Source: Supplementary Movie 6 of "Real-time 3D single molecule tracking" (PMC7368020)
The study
The authors develop 3D-SMART, which scans a laser spot rapidly around a fluorescent molecule in solution, estimates its position from the photons, and moves a piezoelectric stage to keep it centred. No cells are filmed.

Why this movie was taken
It is part of a cell-free transcription assay. A 1218 bp dsDNA template with one Atto 647N label (red channel) diffuses in 22 wt% glycerol with NTPs, E. coli RNA polymerase and a 200 pM ssDNA fastFISH probe. The probe carries Alexa 488 and a quencher (green channel); it is dark alone and fluoresces when paired with the transcribed RNA. Top: the DNA's 3D path, axes in µm; line colour seems to follow time (not stated). A green sphere marks the path whenever probe signal is scored. Bottom left: dsDNA (red) and ssDNA probe (green) intensity in kHz against time, axis about 10 s. Bottom right: photon counts at each XY laser position, in the same two colours. Room temperature.

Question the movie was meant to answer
While one freely diffusing DNA template is followed, does the probe signal change, when and for how long, and what do the DNA signal and motion do meanwhile?

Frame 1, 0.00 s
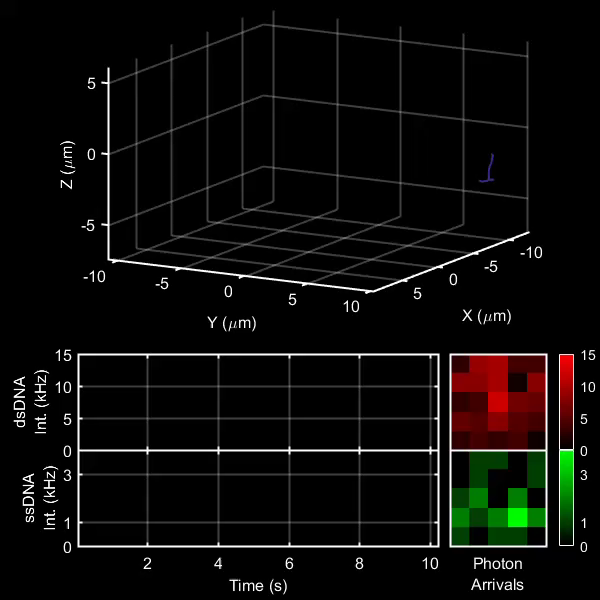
A single 1218 bp DNA template, marked by Atto 647N, is wandering through glycerol solution among RNA polymerases, NTPs and dark fastFISH probes. To transcribe it, a polymerase must bind, melt the duplex and copy one strand, while the growing RNA stays tethered to the template through the enzyme. When the RNA exposes its target sequence, a probe can pair with it; pairing separates Alexa 488 from its quencher, so the probe lights up and travels with the DNA. The experiment asks whether that happens on this one molecule, when, and for how long. Because the probe is scarce (200 pM), its arrival may lag RNA synthesis, so the signal reports RNA that has been made and found, not initiation itself.

At this moment the template is intact enough to fluoresce and is being followed: Atto 647N photons peak at the centre of the scan, and the DNA has already drawn a short, bent path, as thermal collisions would produce. No probe binding is scored. The few Alexa 488 photons are scattered, with their brightest spot off-centre, which fits background or an unbound probe better than a probe held on this DNA. Whether a polymerase is already bound cannot be seen, since it carries no label.

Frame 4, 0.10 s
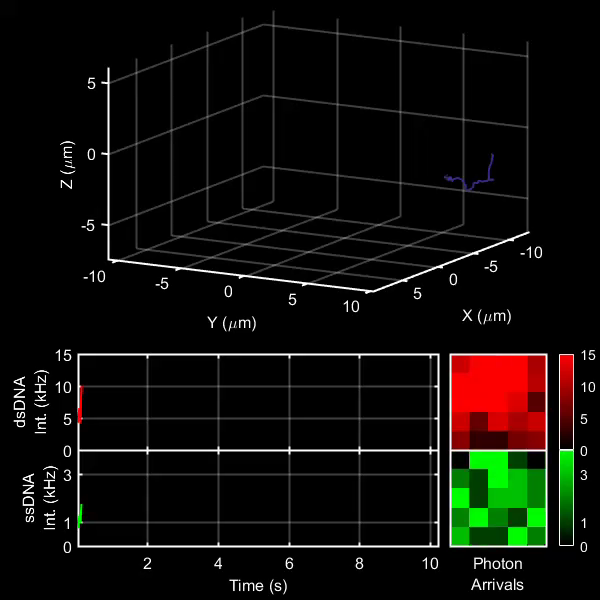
The template is still diffusing freely, with no scored sign of RNA being captured by a probe. In about 0.1 s the DNA travels a couple of micrometres further along a jagged, turning path, as expected of a flexible 1218 bp chain buffeted by solvent. The excursion is too short to give a diffusion coefficient or reveal a bound polymerase.

Atto 647N flickers around 5 kHz, then rises to about 10 kHz. Its photons crowd one edge of the scan before spreading over the centre and one side, so the DNA probably slipped off-centre and moved back into better illumination as tracking caught up; a single dye makes a gain of label unlikely.

Alexa 488 also climbs, from roughly 1 to 1.7 kHz, but its photons remain scattered and no binding is marked. Background or a passing probe could explain this; only sustained signal travelling with the DNA would argue for a hybridized transcript.

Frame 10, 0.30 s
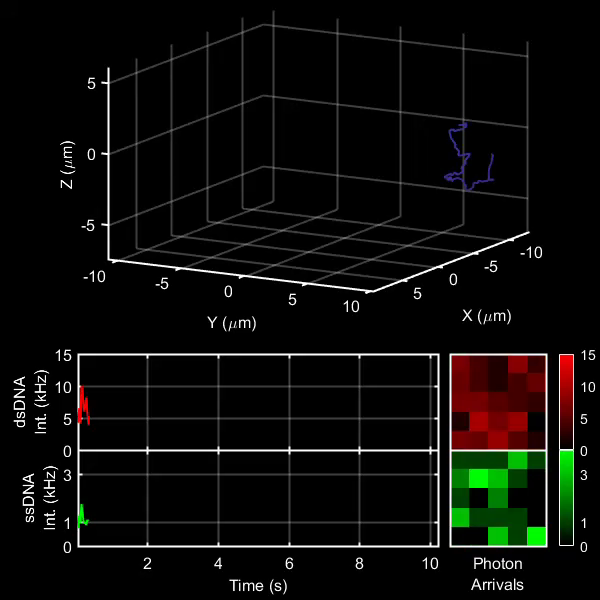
The template remains freely mobile, and no probe-bound transcript is scored. Over these 0.2 s the DNA climbs roughly 4 µm, mostly along Z, in an irregular path with a brief sideways turn and no confinement. That looks like a long excursion for a 1218 bp chain in glycerol; chance, or position error while the signal is weak, may contribute. It does not point to active transport, since polymerase moves along the DNA rather than propelling it through solution.

Alexa 488 falls back to about 1 kHz, with photons still scattered, so the earlier rise was probably background or a brief passing probe rather than stable hybridization. This does not rule out a polymerase or short RNA, both dark here.

Atto 647N drops to about 6 kHz, recovers to 8, then falls to 4. The DNA signal shifts across the scan before fading, so imperfect centring during the climb is likelier than dye loss, particularly as 4 kHz was also seen at the start.

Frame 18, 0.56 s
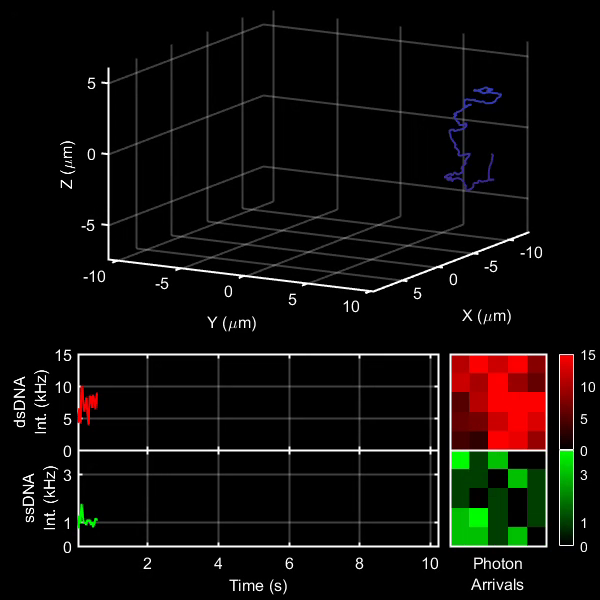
The template keeps diffusing freely, and nothing indicates that a probe has captured RNA on it. The DNA first continues upward by about 2 µm, then swings sideways and doubles back near its highest point. Losing its heading this way supports thermal wandering over a directed drift. A chain this size in dilute glycerol would be expected to cover roughly 2 µm in this time, so the motion gives no hint of a changed molecular load, though an interval this short could not reveal one.

Atto 647N recovers at once from its 4 kHz dip and then fluctuates around 6.5 to 9 kHz. The dye was therefore not lost; brief off-centre illumination remains the likeliest cause, though a short dark state is possible.

Alexa 488 stays near 1 kHz with scattered photons even while the DNA is well lit, so this is probably the background. Polymerase could still be searching, bound or transcribing unseen.

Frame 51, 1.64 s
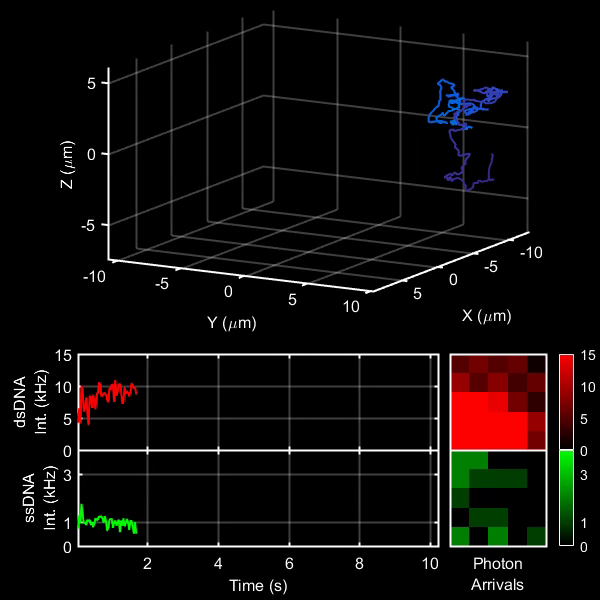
The template keeps diffusing freely as an intact, single labelled molecule, and still no captured transcript is scored. For roughly 0.4 s the DNA retraces a small tangle near its highest point. It then moves sideways, makes a wider loop up and down, and turns back over its own path. Such clustered and longer excursions are expected by chance from Brownian motion, and part of the tangle may be movement along the line of sight, so there is no need to invoke a change in molecular load.

Atto 647N climbs and settles around 8 to 10.5 kHz, probably because the DNA is now held better in the focus. Its photons still shift from edge to edge of the XY scan without dimming, so the early dips, which I put down to poor centring, more likely reflect error along Z or brief dark states.

Alexa 488 stays near 1 kHz, sagging slightly to about 0.6, with scattered photons. That fits background, with no sign of hybridized RNA; any polymerase activity remains dark.

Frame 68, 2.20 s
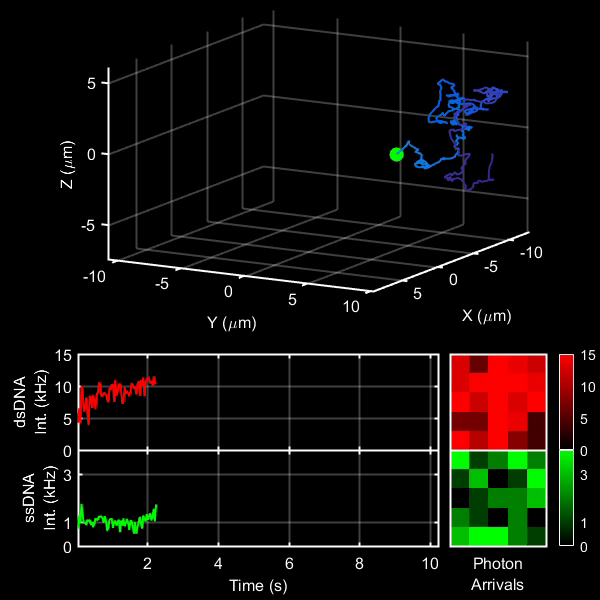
The first possible sign of captured RNA appears on this template: probe signal is now scored at the DNA's position. Alexa 488 recovers from its 0.6 kHz sag to about 1 kHz, then climbs to about 1.7 over the last 0.2 s. If a probe has paired with tethered RNA, a polymerase must already have exposed the target. At 200 pM a given transcript would probably wait minutes for a probe, so that RNA was likely made before this recording began.

The evidence is still thin. The level only matches the unscored rise near 0.1 s, the photons remain scattered rather than centred on the DNA, and one binding should give a step unless averaging blurs it. Background or a passing probe remains possible.

Atto 647N rises to about 11 kHz, probably from better centring. The DNA descends, drifts sideways, tangles briefly and moves on, much of this before scoring, so its motion does not yet reveal added load.

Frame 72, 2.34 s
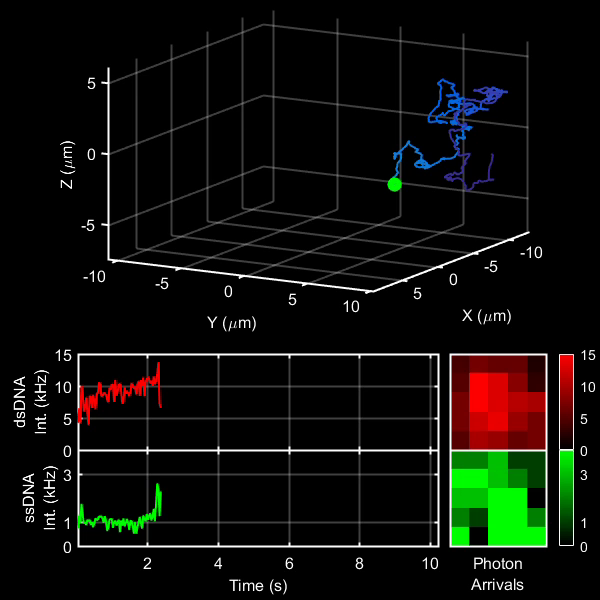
The case for a probe held on RNA tethered to this template grows stronger, though it is not settled. Alexa 488 jumps to about 2.6 kHz, above the unscored early peak, falls to about 1.3, then recovers to about 2.3 while the DNA keeps moving. A probe passing by chance would be unlikely to return so quickly, whereas one carried with the DNA could dim and recover as the complex slips through the focus.

Atto 647N peaks near 14 kHz and falls to about 7 as Alexa 488 dips, fitting shared loss of focus. It then stays low while Alexa 488 recovers, even with its photons centred in XY, so focus alone is not enough. A Z offset, a dye change or a handover to another molecule could contribute.

The DNA lingers, then drops about 2 µm in some 0.07 s. That is long for this chain, perhaps partly tracking error, and shows no slowing from a bound polymerase.

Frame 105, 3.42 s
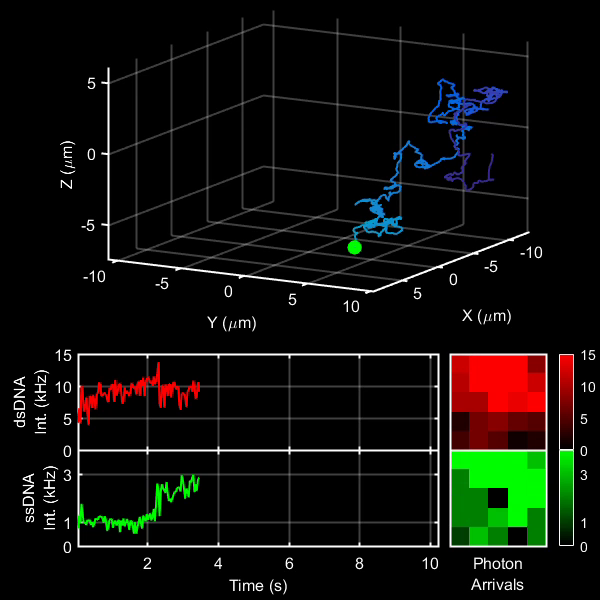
This template now very probably carries a probe paired with its tethered RNA. Alexa 488 has held at roughly 2 to 3 kHz for over a second, about twice its earlier level or more, whereas a free probe would leave the focus within milliseconds. Atto 647N is back near 10 kHz, much as when Alexa 488 was only 1 kHz, so better centring does not explain the gain. The two dyes' photons now tend to shift together across the scan, which they did not do before the signal rose, as expected if probe and DNA travel as one complex. Nonspecific sticking of an unquenched probe remains possible.

Atto 647N's recovery makes permanent dye loss unlikely at the earlier drop; its later brief dip is probably tracking error.

The complex descends through two tangles, moving about 5 µm overall. It nevertheless spreads more slowly than the template did before scoring: its apparent diffusion coefficient, judged from this projected path, is about 2 µm² per second against roughly 5 before. Added polymerase and RNA would slow it in this direction, but polymerase is small beside a DNA coil of this size, so a drop this large is more than I would expect from one enzyme; chance or smaller position error could contribute. Continued Alexa 488 shows the RNA is still held, not that elongation is continuing.

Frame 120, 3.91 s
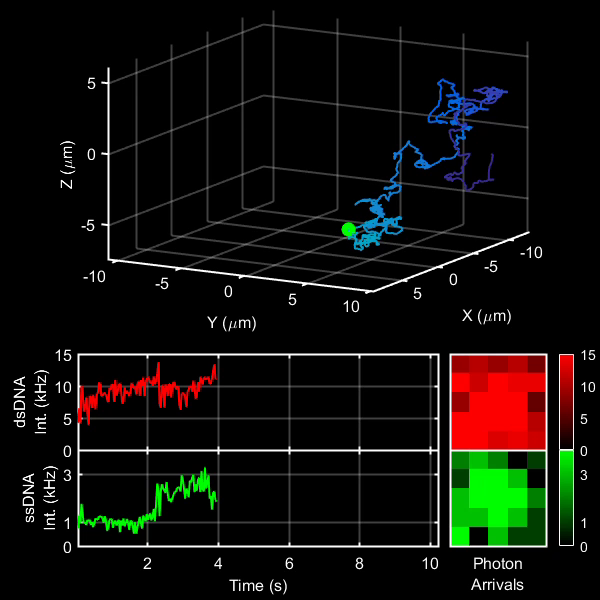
The probe very probably stays paired with RNA on this template, but its signal weakens late in the interval. Alexa 488 peaks near 3.3 kHz around 3.6 s, falls to about 1.6, and ends near 2, still above the 1 kHz background. Its photons largely gather with those of Atto 647N, toward the same side of the scan and then both around the centre, which strengthens the case that dye and DNA travel together.

Atto 647N meanwhile rises from about 10 to 11 kHz, briefly reaching 13.5, so simple defocus of the complex does not explain the fall. Alexa 488 blinking, partial re-quenching or photon noise could; bleaching or probe release should take the signal to background, which has not happened.

The DNA circles in a tangle 1 to 2 µm across, then moves up and sideways. At its pace before the probe signal it would typically have crossed about 3 µm of this view in half a second, so the reduced mobility continues. Extra load from polymerase and RNA could contribute, but so could chance in so short a stretch, or steadier tracking now that Atto 647N is bright; it does not report polymerase progress.

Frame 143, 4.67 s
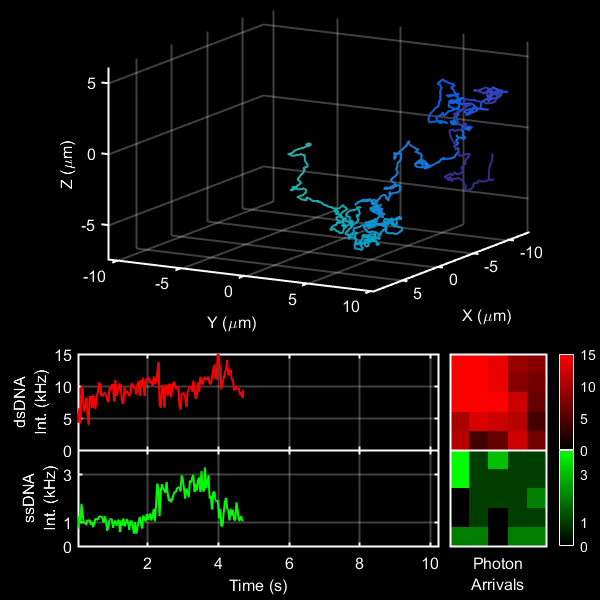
This template has now lost its probe signal, ending an episode scored for roughly 2 s. Alexa 488 falls from about 2 kHz to 0.8 near 4.1 s, rebounds to about 2 just after scoring stops, then drifts back to about 1.1. From about 4 s its photons no longer follow those of Atto 647N, and they do not clearly do so during the rebound, so the rebound is more likely noise or a passing probe than a blink of a still-bound one, though it is brief. The DNA still lies low in the volume when Alexa 488 reaches background, so a higher background at that depth did not produce the episode.

Atto 647N reaches about 15 kHz as Alexa 488 falls, so defocus cannot explain the loss. Alexa 488 bleaching, probe unpairing or release of the RNA with its probe all could. With T7 polymerase, probe and enzyme left the template together at run-off in about 72% of cases [PMC3901038], so release is a real candidate here. Bleaching would leave the complex intact, so this need not mark the end of transcription.

The DNA lingers in its tangle, then travels about 5 µm upward and sideways, spreading faster than it did while the probe shone, as a lightened template might. Half a second is too short to prove it: Atto 647N falls to 8–9 kHz with off-centre photons, as tracking lag would produce, and similar long runs preceded probe signal.

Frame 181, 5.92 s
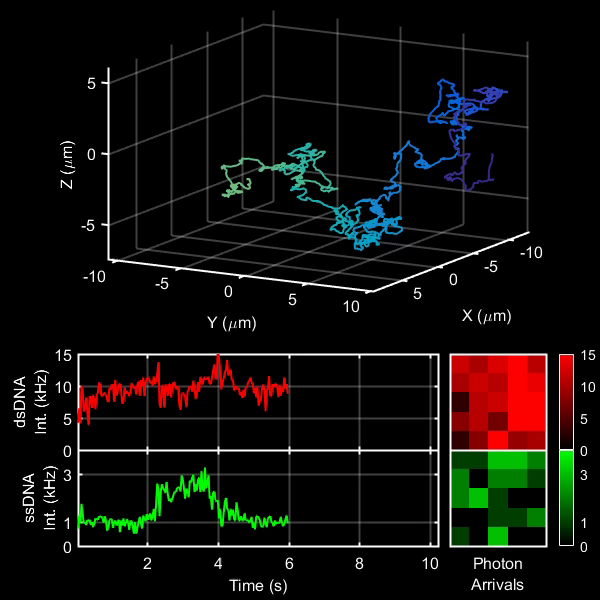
The probe signal does not come back: this template again diffuses with Alexa 488 at about 0.8 to 1.3 kHz, the level before the episode. More than a second at background with scattered photons makes a short blink unlikely. When Atto 647N dips to about 6 kHz near 5.3 s, its photons off-centre, Alexa 488 barely changes, as expected if its remaining light no longer comes from this DNA.

Spontaneous unpairing within seconds seems less likely if the probe was fully paired, since such duplexes usually last longer. That leaves Alexa 488 bleaching or release of the RNA with its probe, which one labelled probe cannot separate. At 200 pM, a replacement probe would not be expected this soon, so darkness does not show that transcription stopped.

Atto 647N recovers to 9 to 11 kHz, so the template persists. The DNA tangles, dips and returns, then wanders several micrometres sideways before turning downward. Its apparent diffusion coefficient is again about 5 to 6 µm² per second, as before the episode and two to three times that during it. Release of polymerase and RNA would fit this better than bleaching in place, which would leave the load on, but one short episode in one molecule makes this only a hint.

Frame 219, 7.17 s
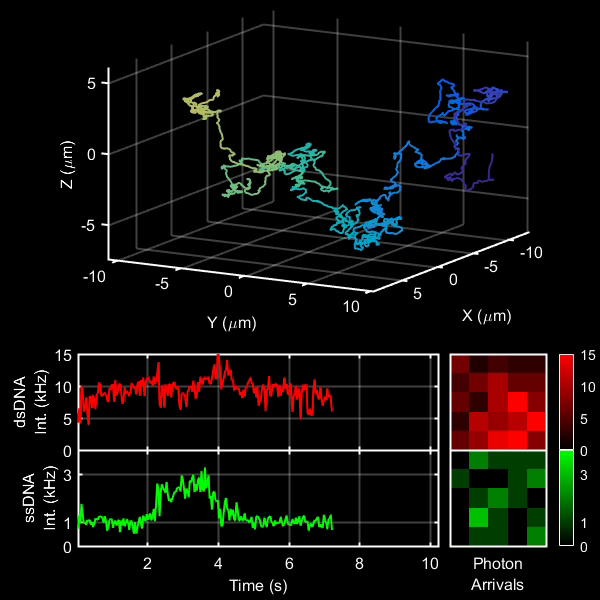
The template goes on diffusing without a detectable captured transcript: Alexa 488 stays near 1 kHz, its photons scattered, now more than 2 s after the episode. Such persistent darkness still fits either Alexa 488 bleaching or RNA release. If the probe bleached in place, it could also keep blocking its target, so the dark interval says little about whether polymerase is working.

The DNA first doubles back into a compact tangle, then climbs about 3 to 4 µm within roughly 0.2 s and tangles again. Atto 647N drops to about 5.5 kHz for some 0.15 s during that climb, its photons evenly spread rather than displaced sideways, then returns to about 11. That fits lag along Z, or a brief dim state of the dye that weakens tracking; capture of another molecule cannot be excluded. Because the long vertical runs near 0.3 and 2.3 s also came with weak signal, their length probably includes tracking error. Atto 647N ends near 6 kHz, off-centre, so bleaching is not indicated.

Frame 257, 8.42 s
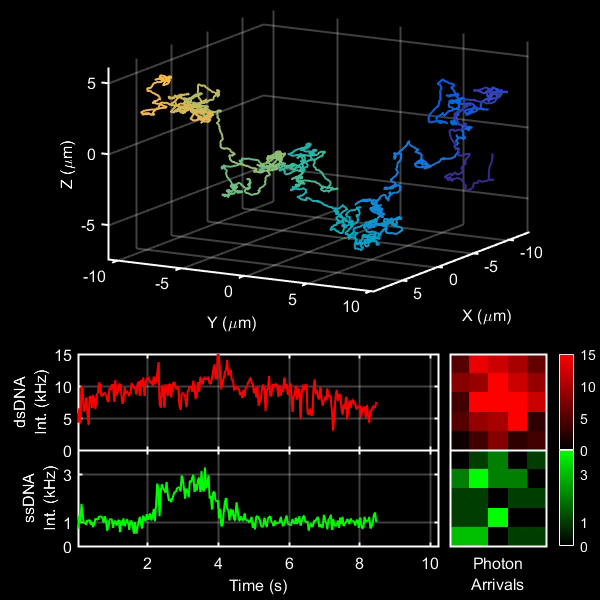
The template persists and keeps diffusing, with no second captured transcript. Alexa 488 stays near 1 kHz, about four seconds after its episode began to fade. Its few photons briefly gather on the same side as those of Atto 647N, but the total does not rise, so this is probably chance. Bleaching and RNA release remain equally open.

Atto 647N dips to about 3 kHz near 7.3 s, recovers to around 9.5, then declines unevenly to 5–7. A single dye should bleach in one step, so this gradual fading fits poorer centring or local optics better. The signal was strongest when the DNA was low in the volume, so height-dependent illumination or detection may contribute, though height alone cannot explain brighter signal at similar heights early on.

The DNA lingers in its tangle for most of a second, shifts sideways and climbs about 2 µm into a smaller one. The 3 kHz dip brings no long run, so weak signal alone does not produce such excursions. Nothing here shows altered load.

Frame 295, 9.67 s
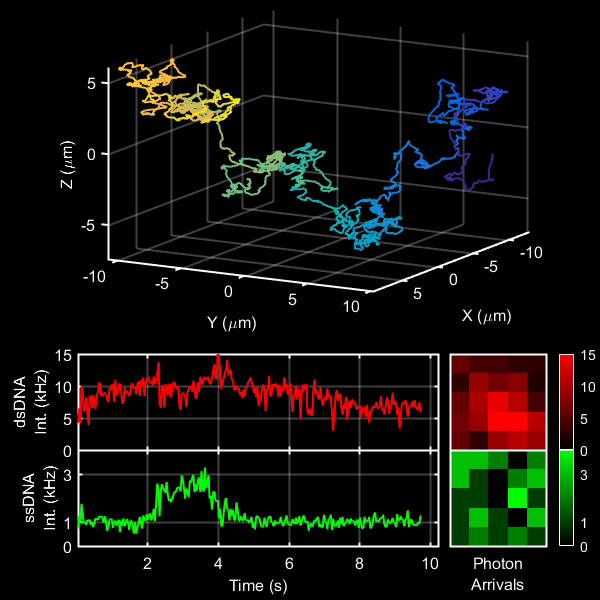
The template stays intact and mobile, and still no second captured transcript is scored. Alexa 488 remains at about 0.8 to 1.3 kHz with scattered photons, more than five seconds after its episode began to fade. This recording so far therefore holds one episode of probable RNA capture, roughly 2.2 to 4.2 s, whose end still fits either Alexa 488 bleaching or RNA release.

The DNA loops through a few micrometres near its highest point, then turns back, crosses its earlier tangle and wanders slightly past it. Such a return argues against steady flow carrying it away and shows no sticking; it gives no evidence of altered load.

Atto 647N stops declining and holds around 6 to 9 kHz, apart from a brief dip to about 3.5 near 9.15 s, so the dye has not bleached. Its photons then swing to the opposite side of the scan, probably tracking lag as the DNA reverses. Signal stays weaker than on its earlier visit to this apparent region, so height alone again falls short.

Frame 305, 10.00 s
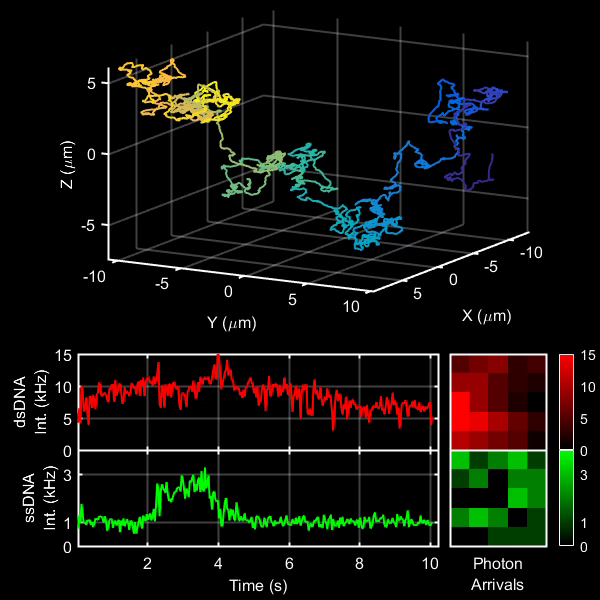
The template is still diffusing with no captured transcript detectable, so the record to this point holds a single episode of probable RNA capture lasting about 2 s. Alexa 488 stays near 1 kHz with scattered photons, even while Atto 647N holds steady at about 6.5 to 7.5 kHz and the DNA is clearly in view. Whether that episode ended by Alexa 488 bleaching or by RNA release remains open, as does any dark polymerase activity since.

The DNA adds small loops within a micrometre or two of its earlier tangle and turns slightly upward, an ordinary distance for free diffusion over a third of a second, with no sign of changed load.

In the last moments Atto 647N falls to about 4 kHz as its photons crowd one edge of the scan. The DNA is probably slipping off-centre; similar dips recovered before, but whether tracking is lost here cannot be told. Light remaining at that edge argues against bleaching so far.

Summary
In this cell-free system, RNA polymerase copies a DNA template into RNA that stays tethered through the enzyme until release. A fastFISH probe that pairs with exposed RNA target loses its quenching and should then shine while travelling with the DNA. One Atto 647N-labelled template diffused freely for about 10 s, wandering over many micrometres with tangles, reversals and occasional long runs. Until about 2 s, Alexa 488 stayed near 1 kHz apart from a brief early rise. It then climbed, reached 2.6 kHz by 2.3 s, peaked near 3.3 around 3.6 s, touched 0.8 at 4.1 s, rebounded briefly and was back near 1 kHz by about 4.7 s. During the episode its photons tended to shift across the scan with those of the DNA; before it and from about 4 s they did not. A probe was therefore very probably held on tethered RNA. No second episode followed. Atto 647N fluctuated between about 3 and 15 kHz but persisted, so the template outlasted the probe signal. Polymerase initiation, elongation and release were never seen directly.

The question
Yes, the probe signal changes: there is one episode, scored from about 2.2 to 4.1 s, with Alexa 488 at two to three times its background. Meanwhile the DNA keeps diffusing, but with an apparent diffusion coefficient of about 2 to 3 µm² per second in this projection, roughly half its value before and after. Atto 647N spikes and drops near 2.3 s, recovers to about 10 kHz, and reaches 15 near 4 s as Alexa 488 fades. The movie answers clearly when and for how long, but only partly what this means. It cannot separate probe bleaching from RNA release, or show that polymerase was elongating. The baseline is at 1.64 s, co-travelling signal at 3.42 s, the completed episode at 7.17 s and the lack of recurrence at 10.00 s.

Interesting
First, Alexa 488 rises and falls partly gradually, although one dye should switch in steps. Much of the bright period coincides with the DNA lying low in the volume, so height-dependent detection may shape it. A higher background there is unlikely, since Alexa 488 reached 0.8 kHz while the DNA was still low. The shared photon shifts favour a bound probe. Confidence is fairly high that the light travelled with the DNA, moderate that it marks RNA. Tracking DNA at matched heights without polymerase or NTPs would test this.

Second, the signal lasts only about 2 s, short for a fully paired duplex. Bleaching or RNA release could end it; which one is uncertain. With T7 polymerase, probe and enzyme usually left the template together at run-off [PMC3901038]. Lower laser power should lengthen the signal if bleaching dominates, and a second probe, or polymerase stalled by omitting an NTP, would test release.

Third, the slower motion starts and ends roughly with the probe signal, as a load of polymerase and RNA gained and shed could produce. Halving seems large for one enzyme on a DNA coil this big, and in the study's movie of a similar DNA tracked alone, mobility also varied up to twofold between 2 s stretches. Atto 647N was brightest when that DNA lay low too, so its peak near 4 s probably reflects position rather than polymerase, and better light may also reduce tracking error. Confidence is low. Many trajectories sorted by probe signal, with a labelled polymerase, would test it.

